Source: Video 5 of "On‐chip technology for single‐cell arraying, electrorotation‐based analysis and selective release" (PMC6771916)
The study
The authors build a microfluidic chip, 50 µm high, with two rows of vertical metal-covered pillar electrodes, each wired separately. Four neighbouring pillars form one microcage. Electric fields act on single suspended cells by negative dielectrophoresis (DEP, a force pushing cells towards weaker field) or by a rotating field.

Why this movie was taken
To test control of individual microcages by changing the signal on single electrodes. Human HEK 293 cells are suspended in a 100 mS/m isotonic sugar solution. Printed settings are 500 kHz, 5 V and 1 V, 200 nL/min; in the paper's protocol the lower voltage is on the upstream (entrance) electrodes and the higher on the downstream (exit) ones. Unstained, transmitted-type greyscale view, one panel: two rows of dark round electrodes with dark leads. Printed text gives the DEP mode; "OFF" marks electrodes without signal. Clock 0 to 55 s. Scale bar 80 µm.

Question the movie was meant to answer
How do flowing cells behave near the electrodes, and does this depend on the signals applied to individual electrodes?

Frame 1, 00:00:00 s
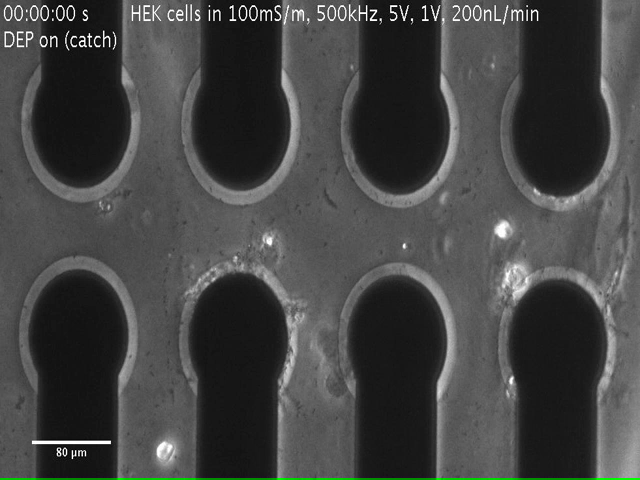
Single human HEK 293 cells are suspended in a slow stream between metal-covered pillars, and four neighbouring pillars form each microcage. A detached HEK cell rounds up, and its thin lipid membrane insulates the conductive cytoplasm. In an alternating field, ions accumulate on both sides of that membrane. While this shell screens the interior, the cell polarises less than the surrounding medium and is pushed toward weaker field: negative DEP. Higher frequencies let field enter the cytoplasm, so the response at 500 kHz depends on cell size, membrane capacitance and the medium's conductivity. A cell is held only where this push balances drag from the flow. Weak upstream and strong downstream electrodes should admit a cell and then block its exit; switching single electrodes tests whether that barrier is local.

The signal is on in catch mode, with no electrode marked OFF. One compact, rounded, refractile cell, roughly 15–20 µm across, lies inside the last cage, between the last two electrode pairs and away from the metal. This fits a cell held by repulsion, but one frame cannot show whether it is held, stuck or passing, or which way the medium flows. Another rounded cell lies between two lower leads, outside the cages. Irregular material, probably cell clumps or debris, clings to some lower pillars, so contact alone does not prove electrical attraction.

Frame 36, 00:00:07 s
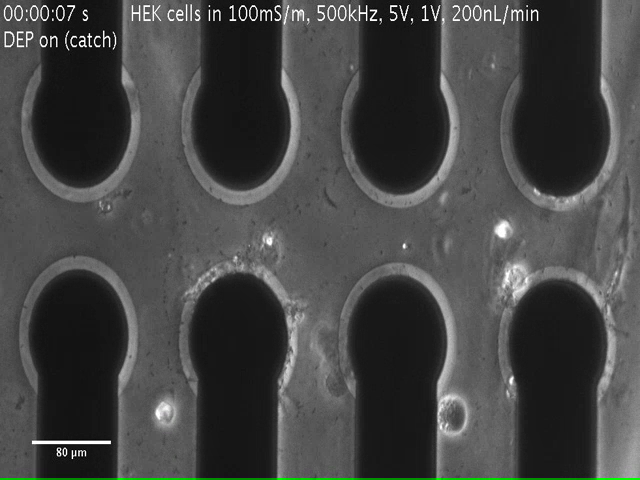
Flow is starting to carry HEK cells toward the cages from between the lower leads, so the lower electrodes are probably the upstream, 1 V side and the upper ones the 5 V exit barrier. The rounded cell between the first two lower leads hardly advances for about 2 s, slowly rolling, then speeds up to a little over 10 µm/s, covering about 30 µm in all (corrected, as all distances here, for a picture stretched along the flow by about a third). From about 4 s a larger, granular cell or small cluster slips out from the edge of the third lower lead.

The two then gain speed together, although they are in separate passages and still between the straight leads, where the passage does not narrow. The stream itself is therefore probably picking up; release of one cell from light surface contact would not explain a shared acceleration. Drag is winning over any electrical push at the entrance.

The compact cell inside the last cage stays still, but so does the material on the pillars, so adhesion remains as possible as trapping.

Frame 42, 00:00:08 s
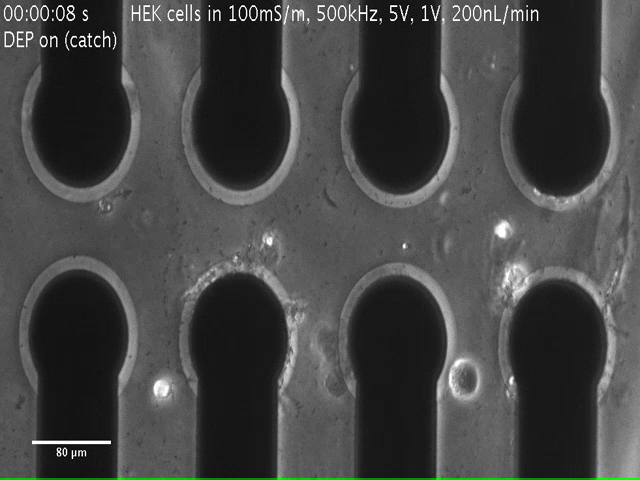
Drag still outweighs any electrical push on both incoming HEK cells, which head for different gaps between the lower, probably 1 V, pillars. The small refractile cell advances about 17 µm at a nearly steady 15 µm/s, while the larger granular cell or cluster covers about 27 µm and speeds up slightly. The larger body, just under 30 µm across by the printed scale bar, must span much of the 50 µm channel height, so it probably samples the fast mid-height flow; the smaller cell may ride nearer the slow floor or ceiling.

The larger body also veers about 10 µm away from the third lower electrode as the lead widens into the pillar. Negative DEP would push it this way, and acts more strongly on larger cells because the force scales with volume, but streamlines bending around the pillar would do the same. Neither body slows or is turned back, as expected if the weak entrance admits cells. The cell inside the last cage remains still.

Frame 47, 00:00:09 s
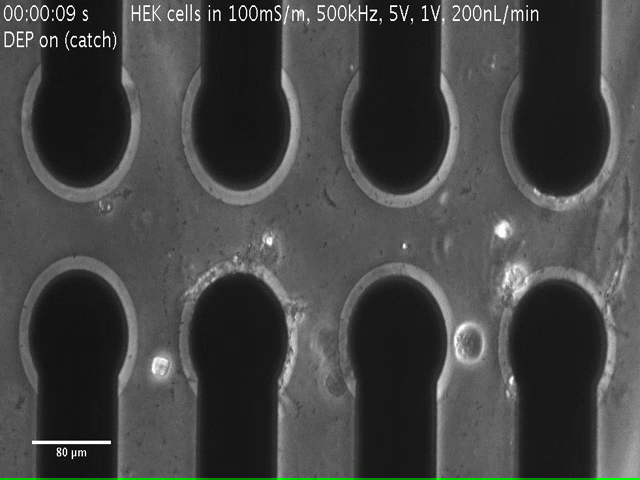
Drag still carries both incoming HEK cells through the lower, probably 1 V, entrance gaps. The small cell covers about 17 µm and the granular one about 27 µm. Both advance slowly at first, then roughly double their step at the same moment, although they are in different gaps. This points to a shared flow surge or uneven frame timing rather than a local DEP change.

The small cell also changes from a blurred bright spot to a sharper, squarish outline. It probably tumbles or shifts in height; field-driven lift toward mid-channel is possible, but nothing here measures height.

The larger body has a smooth, continuous rim around granular contents, so a single enlarged cell now seems likelier than a cluster. It moves another 5 µm or so sideways, skirting the third pillar, which fits either repulsion or curving streamlines. Neither cell has reached the probable 5 V exit barrier, so capture remains untested. The cell inside the last cage stays put.

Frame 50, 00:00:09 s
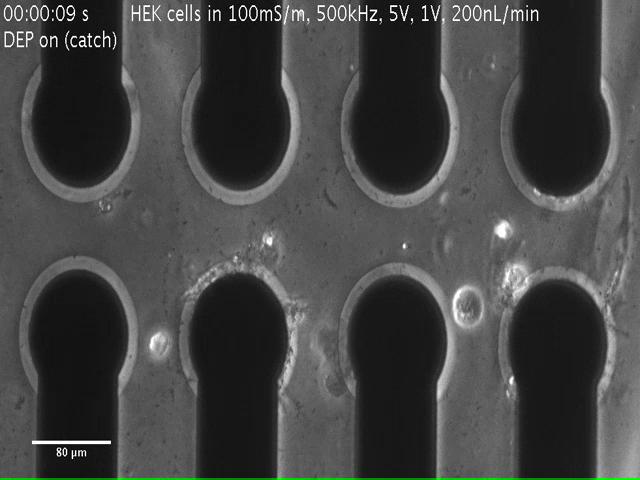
The larger HEK cell passes the narrowest part of the entrance gap without being repelled or stopped, so the probable 1 V barrier is weaker than drag. It covers about 27 µm and still gains slightly in speed. Flow alone should slow a cell once the gap starts to widen. Negative DEP would oppose it before the gap and help it inward afterwards, but the gain is too small to prove that.

It also keeps close to the third pillar, even drifting back a couple of µm, so its earlier sidestep now looks more like curved streamlines than repulsion. The smaller cell advances about 16 µm, also slightly accelerating, and its squarish outline rounds off, probably as it tumbles.

The large cell's oval outline has the same proportions as the stretched pillars, so the cell is really round rather than drawn out by field or shear. The cell in the last cage stays put.

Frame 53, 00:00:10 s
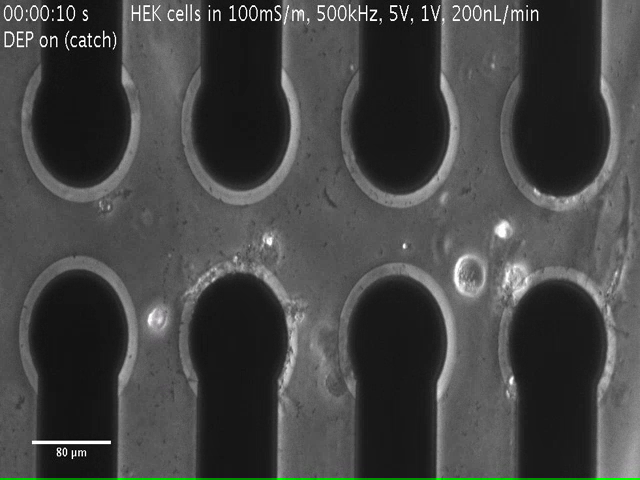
The large HEK cell has come through the entrance gap and is moving into the last microcage, slowing as it goes. Each successive step shortens, by about a quarter overall, over roughly 24 µm (corrected for the stretched picture). The stream probably spreads and slows where the pillar surfaces curve apart. The probable 5 V exit barrier is still about 100 µm ahead, and since DEP fades steeply with distance, early braking by it is less likely, though not excluded.

The smaller cell does the opposite: it passes the narrowest part of its own gap with slightly lengthening steps, covering about 19 µm near the midline. Opposite trends at the same moment argue against a shared flow change here and point to each cell's local surroundings. A weak inward push just past the 1 V pillars could add to the smaller cell's speed, but so could a shift toward faster mid-height flow.

The large cell hardly deviates sideways, so strong repulsion is not evident. The refractile cell already in its cage remains still, and capture is untested.

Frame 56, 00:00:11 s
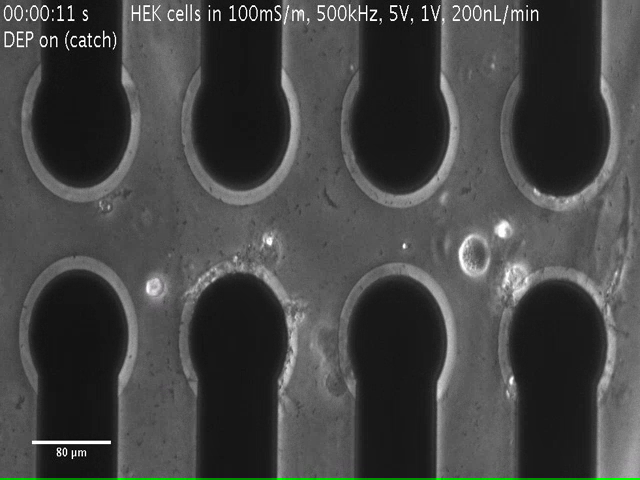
Flow still dominates as the large HEK cell enters the open centre of the last microcage and slows further. It covers only about 16 µm (corrected for the stretched picture), against 24 µm in the last interval, and drifts a few µm sideways onto the midline between the pillars. Spreading streamlines past the pillar tips explain both. The probable 5 V exit barrier may add braking here, but a halt or reversal would be needed to show that.

The smaller cell advances about 24 µm through the widening part of its own gap, about what the large cell covered at the same stage. DEP-driven velocity rises roughly with the square of cell radius, so similar progress by such different sizes favours drag over field at the entrance, although their heights are unknown. Both cells take their longest step at the same moment, probably a small flow or timing fluctuation.

The refractile cell in the last cage does not move, even though the large cell has been carried to within roughly 35 µm of it, so it is trapped or stuck.

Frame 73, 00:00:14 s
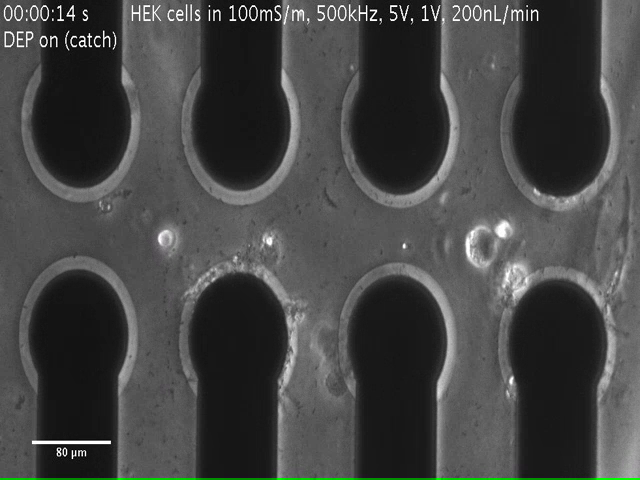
The microcages are now probably catching both incoming HEK cells: each slows to a creep inside its cage, about 8–9 µm short of the centre on the entrance side, where the push from the 5 V exit pillars can nearly balance drag. The small cell advances about 37 µm, with about half of that in the first half-second, then slows to about 4 µm/s without touching anything. Spreading streamlines alone should slow it but still carry it through the exit gap.

The large cell stops sooner, after a further 6 µm or so, while the small one keeps moving, so a sudden flow stop cannot explain its halt. However, it has reached the refractile cell, which could be blocking it. Its sideways drift of about 6 µm toward that cell could reflect centring by the cage or attraction between the dipoles the field induces in neighbouring cells; the small cell, with no close neighbour, also drifts about 12 µm sideways.

The refractile cell does not yield on contact, so adhesion now seems likelier than free trapping. The small cell is therefore the cleaner evidence for capture; switching the signal off would test it.

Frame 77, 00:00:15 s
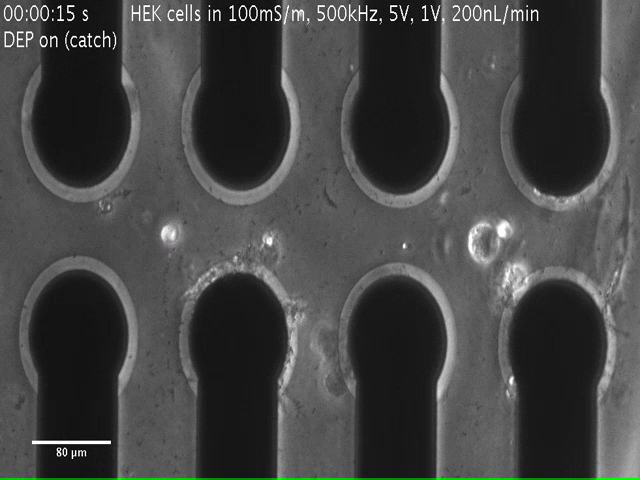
The two newcomers are now almost stationary, but still creep within their cages instead of resting at a fixed balance point. Each HEK cell advances about 2–4 µm toward the probable 5 V exit pillars and shifts up to 3 µm sideways, close to the speed the small cell had already slowed to.

This slow approach fits repulsion from the exit electrodes nearly cancelling drag. However, cells of such different sizes creep alike and in the same direction, which also points to a shared weak current. No freely passing cell shows how fast the stream runs now, so a general slowdown cannot be excluded.

The small cell drifts sideways without a close neighbour, weakening the idea that dipole attraction draws the large cell toward the refractile one, which still does not yield. The small cell's bright interior becomes asymmetric, probably from slight turning or a height change; suspended cells rotate easily.

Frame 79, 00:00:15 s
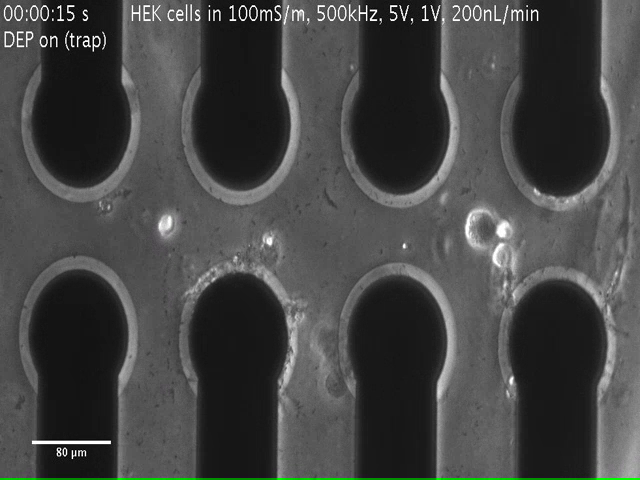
The label changes from "catch" to "trap", and the HEK cells are pushed away from the lower pillars and just past their cage centres, the strongest sign so far of negative DEP. Trap mode probably raises the entrance voltage, closing each cage with repulsion from all four sides. Within the same clock second, the large cell moves about 11 µm and the small one about 6 µm toward the exit (stretch-corrected), both also shifting about 3 µm toward the cage's lengthwise midline. The large cell's steps shorten just downstream of the centre, as expected where the exit pillars' push begins to cancel drag and the new entrance push.

Part of the clump on the fourth lower pillar proves to be a loosely held rounded cell: it comes off, accelerates over about 20 µm and trails a debris strand, probably adhesive. A flow surge alone explains its sideways path poorly.

The large cell slides alongside the refractile cell, so that neighbour was not fully blocking it. The refractile cell and second-pillar debris stay put, which favours firm adhesion.

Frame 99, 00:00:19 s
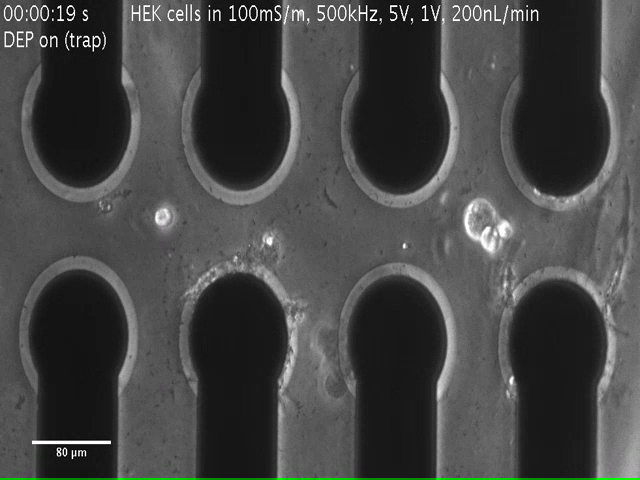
The closed cages now hold the HEK cells against the stream. The newcomers lie within about 5–7 µm of their cages' lengthwise midlines, but have crept to about 7–10 µm past the centre toward the exit. This fits continuing drag shifting the balance point downstream until the exit pillars push back harder. Both cells advance only about 5–6 µm in 4 s, far slower than when they entered, and the small one briefly slips back about 1 µm on the way. It is still inching forward at the end, so full equilibrium is not shown.

The cell freed from the fourth lower pillar moves fastest in the first second, then slows to a crawl. It shifts about 17 µm inward and sideways, leaving most of its debris strand behind, and ends touching both the large and refractile cells. Repulsion into a shared field minimum probably brings them together; dipole attraction or sticky membranes could then hold them. Its internal bright line reorients, probably as it turns. The refractile cell still does not move, so adhesion remains likely.

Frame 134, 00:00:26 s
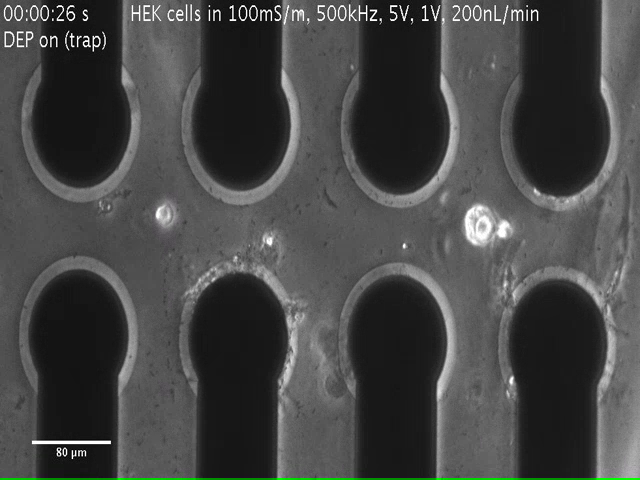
The closed last cage gathers two HEK cells toward one field minimum. The freed cell slides about 10 µm toward the exit and 9 µm sideways, mostly within 4 s, while the large cell shifts back about 3–5 µm toward the entrance. The freed cell ends up as a ring within the large cell's outline, almost certainly stacked above or below it: cell engulfment would take far longer than seconds. Electrodes spanning the channel height confine cells mainly in the plane, leaving room to stack. This weakens my suggestion of dipole attraction, because cells stacked across a sideways field should repel; a shared minimum, perhaps aided by sticking, fits better.

The small cell does not creep steadily but bobs: it slips back about 4 µm toward the entrance, then moves forward about 5 µm. The stack, three pillars away, moves back and forward with it, by about 2 µm. A faint, out-of-focus body drifting up to the entrance of the last cage keeps the same rhythm, slowing from about 20 to 5 µm/s and then speeding to about 50 µm/s. One pulsing stream therefore probably pushes all three; syringe pumps are known to fluctuate at low flow rates [PMC7231304]. The stream runs while the cells are held, and their springy response shows they are trapped rather than stuck. The refractile cell remains fixed.

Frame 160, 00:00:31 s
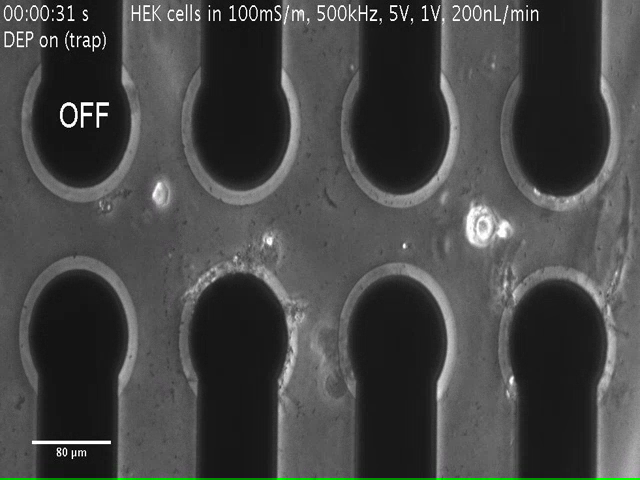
Switching off one exit pillar opens the first cage: the small HEK cell, held there until now, moves toward the exit between that pillar and its powered neighbour. Beforehand it bobs along the flow over about 6–8 µm for 5 s, returning each time while its bright interior reorients, probably as it turns. The stack in the last cage bobs with it by a few µm, so both sit in elastic traps loaded by the same pulsing stream. This shows a true force balance and rules out firm adhesion.

Meanwhile the faint body passes between the powered entrance pillars of the last cage, fastest just beyond the narrowest part at over 100 µm/s, then slows inside the cage, slides around the stack's edge and lodges there as a wispy fringe. The closed entrance therefore does not stop everything. A small or leaky cell fragment would feel little DEP; an inward push after the gap may also have added to its speed.

Within about half a second of the OFF label appearing, the small cell advances about 16 µm (stretch-corrected) and shifts about 3–4 µm toward the silent pillar. Drag probably now exceeds the weakened barrier, while the powered neighbour may push it sideways. The field minimum itself may also have moved toward the OFF pillar. The stack does not follow, arguing for local control over a flow surge. The small cell has not yet cleared the gap, so full release remains unshown.

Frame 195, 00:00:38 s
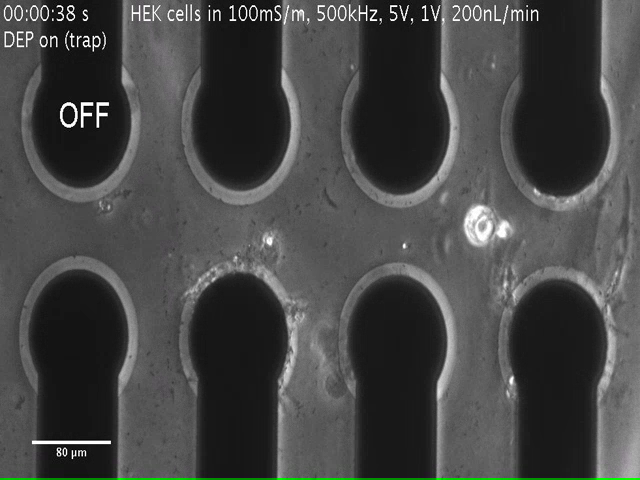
Switching off one exit pillar has released the small HEK cell completely. With that corner of the barrier gone, drag carries the cell through the exit gap at roughly 35–40 µm/s, then faster, about 60 µm/s, past the narrowest part (stretch-corrected). It slows between the leads, where the passage widens, and is gone by about 36 s. Flow narrowing can explain much of this, but negative DEP from the powered neighbour could oppose the cell before the gap and push it outward afterwards.

The cell also drifts about 20 µm toward the silent pillar's side, mostly after the narrowest part. Repulsion from the powered side or oblique flow could cause this.

The stacked cells in the last cage do the opposite of escaping: within 2 s they slip back about 3 µm toward the entrance, then recover over the next 5 s. This is probably another lull in the pulsing stream, though switching a distant pillar may also have redistributed the field slightly. The wispy material caught on the stack swings to its exit side and trails about 20 µm downstream, showing that fluid still flows past the held cells. Their exit pillars stay on, so control is probably local; sticking to the fixed refractile cell remains an alternative. The first cage stays empty, with no new cell arriving to test it.

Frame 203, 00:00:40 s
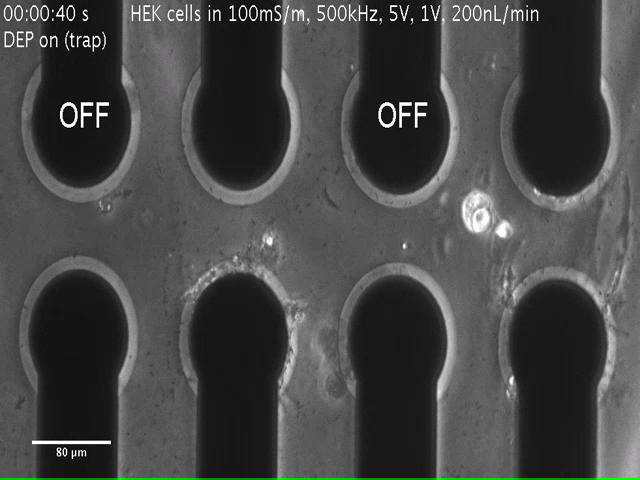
Switching off a second exit pillar, the third one, opens the last cage, and the stacked HEK cells begin to leave. They edge forward by no more than 1–2 µm until the OFF label appears; within the same clock second the large cell advances about 10 µm (stretch-corrected) toward the exit gap and about 3 µm toward the silent pillar, much like the small cell's release. The wispy material on their exit side moves off with them. Drag probably now exceeds the weakened barrier. The first pillar was already off without dislodging them, so this cage responds to its own bordering electrodes.

The stack pulls away from the refractile cell, which stays put. Sticking to that fixed neighbour was therefore not what held the stack, making the earlier alternative unlikely. The refractile cell itself is almost certainly stuck to a surface.

The two moving cells stay together, but the freed cell's ring lags by about 4 µm. They may be tilting or sliding in flow that differs with height, bound weakly if at all. Neither has yet cleared the gap.

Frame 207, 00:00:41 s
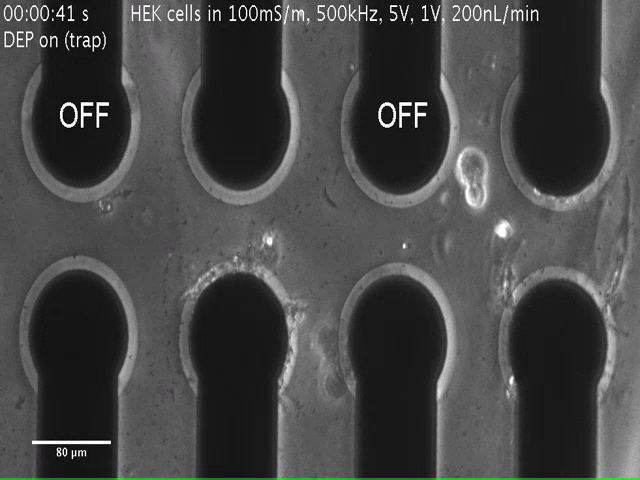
The large HEK cell and its smaller companion are now leaving the last cage through the exit gap beside the silent third pillar. The large cell leads, covering about 32 µm (stretch-corrected) at roughly 40 µm/s, with its longest step last. That resembles the small cell's earlier release and fits drag in a narrowing passage, with little barrier left. It drifts another 5 µm toward the silent pillar and skirts its rim, off the gap's midline, as expected if only the powered neighbour still repels it.

The smaller cell covers only about 18 µm, so the stack opens into two bodies in tandem, still touching or slightly overlapping. This confirms stacking rather than engulfment. The smaller cell probably lay nearer the slow floor or ceiling, and the quickening stream could also draw them apart. Any sticking is loose enough to let them slide or pivot.

The refractile cell stays fixed. The pair has not yet passed the narrowest part.

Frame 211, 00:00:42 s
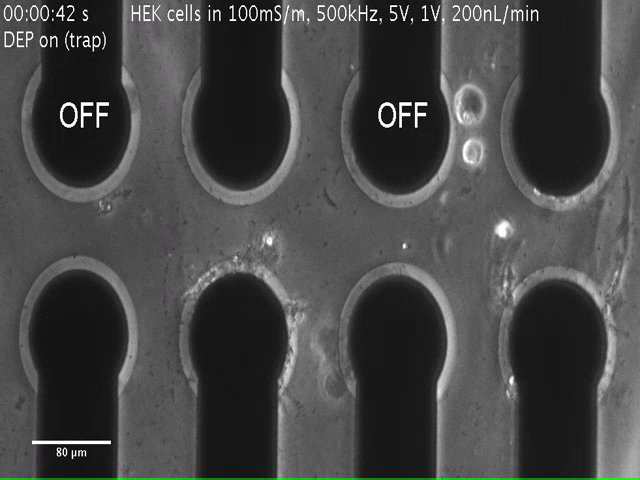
The two HEK cells come fully apart as drag carries them out of the opened last cage. They slide from touching to clearly separate, with no visible tether, so any sticking between their membranes was weak. The large cell moves about 48 µm (stretch-corrected) at roughly 60 µm/s; the smaller covers about 34 µm at just over 40 µm/s, widening the gap steadily.

At the same distance along the gap, the smaller cell still takes shorter steps than the large one did. Position in the narrowing stream alone therefore cannot explain its lag. The smaller cell probably rides nearer the slow floor or ceiling, while the large cell, about 30 µm across, must occupy faster mid-height flow.

The large cell has passed the narrowest part without slowing, perhaps helped outward by the powered neighbour, though the gain is small. It skirts the silent pillar without sticking, as the small released cell did. Its bright granules gather at the rear, suggesting slight turning. The refractile cell remains fixed.

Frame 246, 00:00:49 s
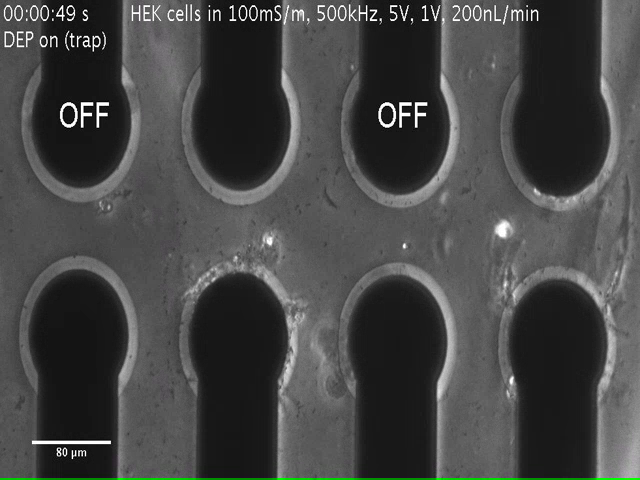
Both HEK cells have now left the last cage completely, and drag carries them out of view between the third and fourth leads, the large cell first and the smaller one about 1.5 s later. The smaller cell passes the narrowest part of the gap at roughly 50 µm/s (stretch-corrected), then slows to about 35 and finally near 20 µm/s. Spreading flow beyond the pillars explains the direction of this change. If the leads are flat metal films, the stream can spread over them too, strengthening the effect; fading outward repulsion from the powered neighbour may also contribute.

The large cell slows first, so the smaller one stops falling behind and begins to catch up. Both drift roughly 10 µm toward the silent pillar's lead, as the first released cell did, fitting either one-sided repulsion or oblique flow.

The refractile cell stays attached. No new cell arrives, so the two opened cages remain untested for recapture.

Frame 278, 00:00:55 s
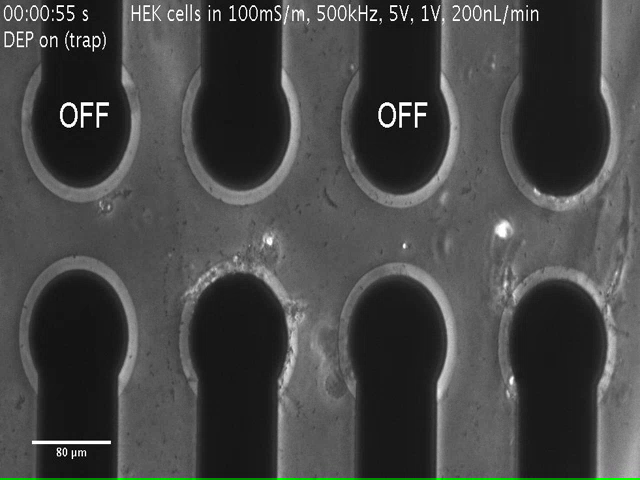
The system does not visibly change: the two opened cages stay empty of mobile HEK cells, and none arrives over these last 6 s. With no drifting cell as a tracer, this stretch cannot show whether the stream still runs, nor whether the half-open cages could catch again.

The refractile cell stays in place beside the fourth pillars, although the barrier that gave way for its neighbours is still down. Having ignored catch mode, trap mode, contact and the opening of its cage, it is almost certainly held by adhesion to the channel surface, so it should not be counted as trapped.

The mobile cells therefore carry the answer: HEK cells stopped against the flow while their exit pillars were powered, and left within seconds of one bordering pillar going silent, each cage responding to its own electrode. That strongly supports local negative DEP balancing drag, though only three cells were tested and no pillar was switched back on.

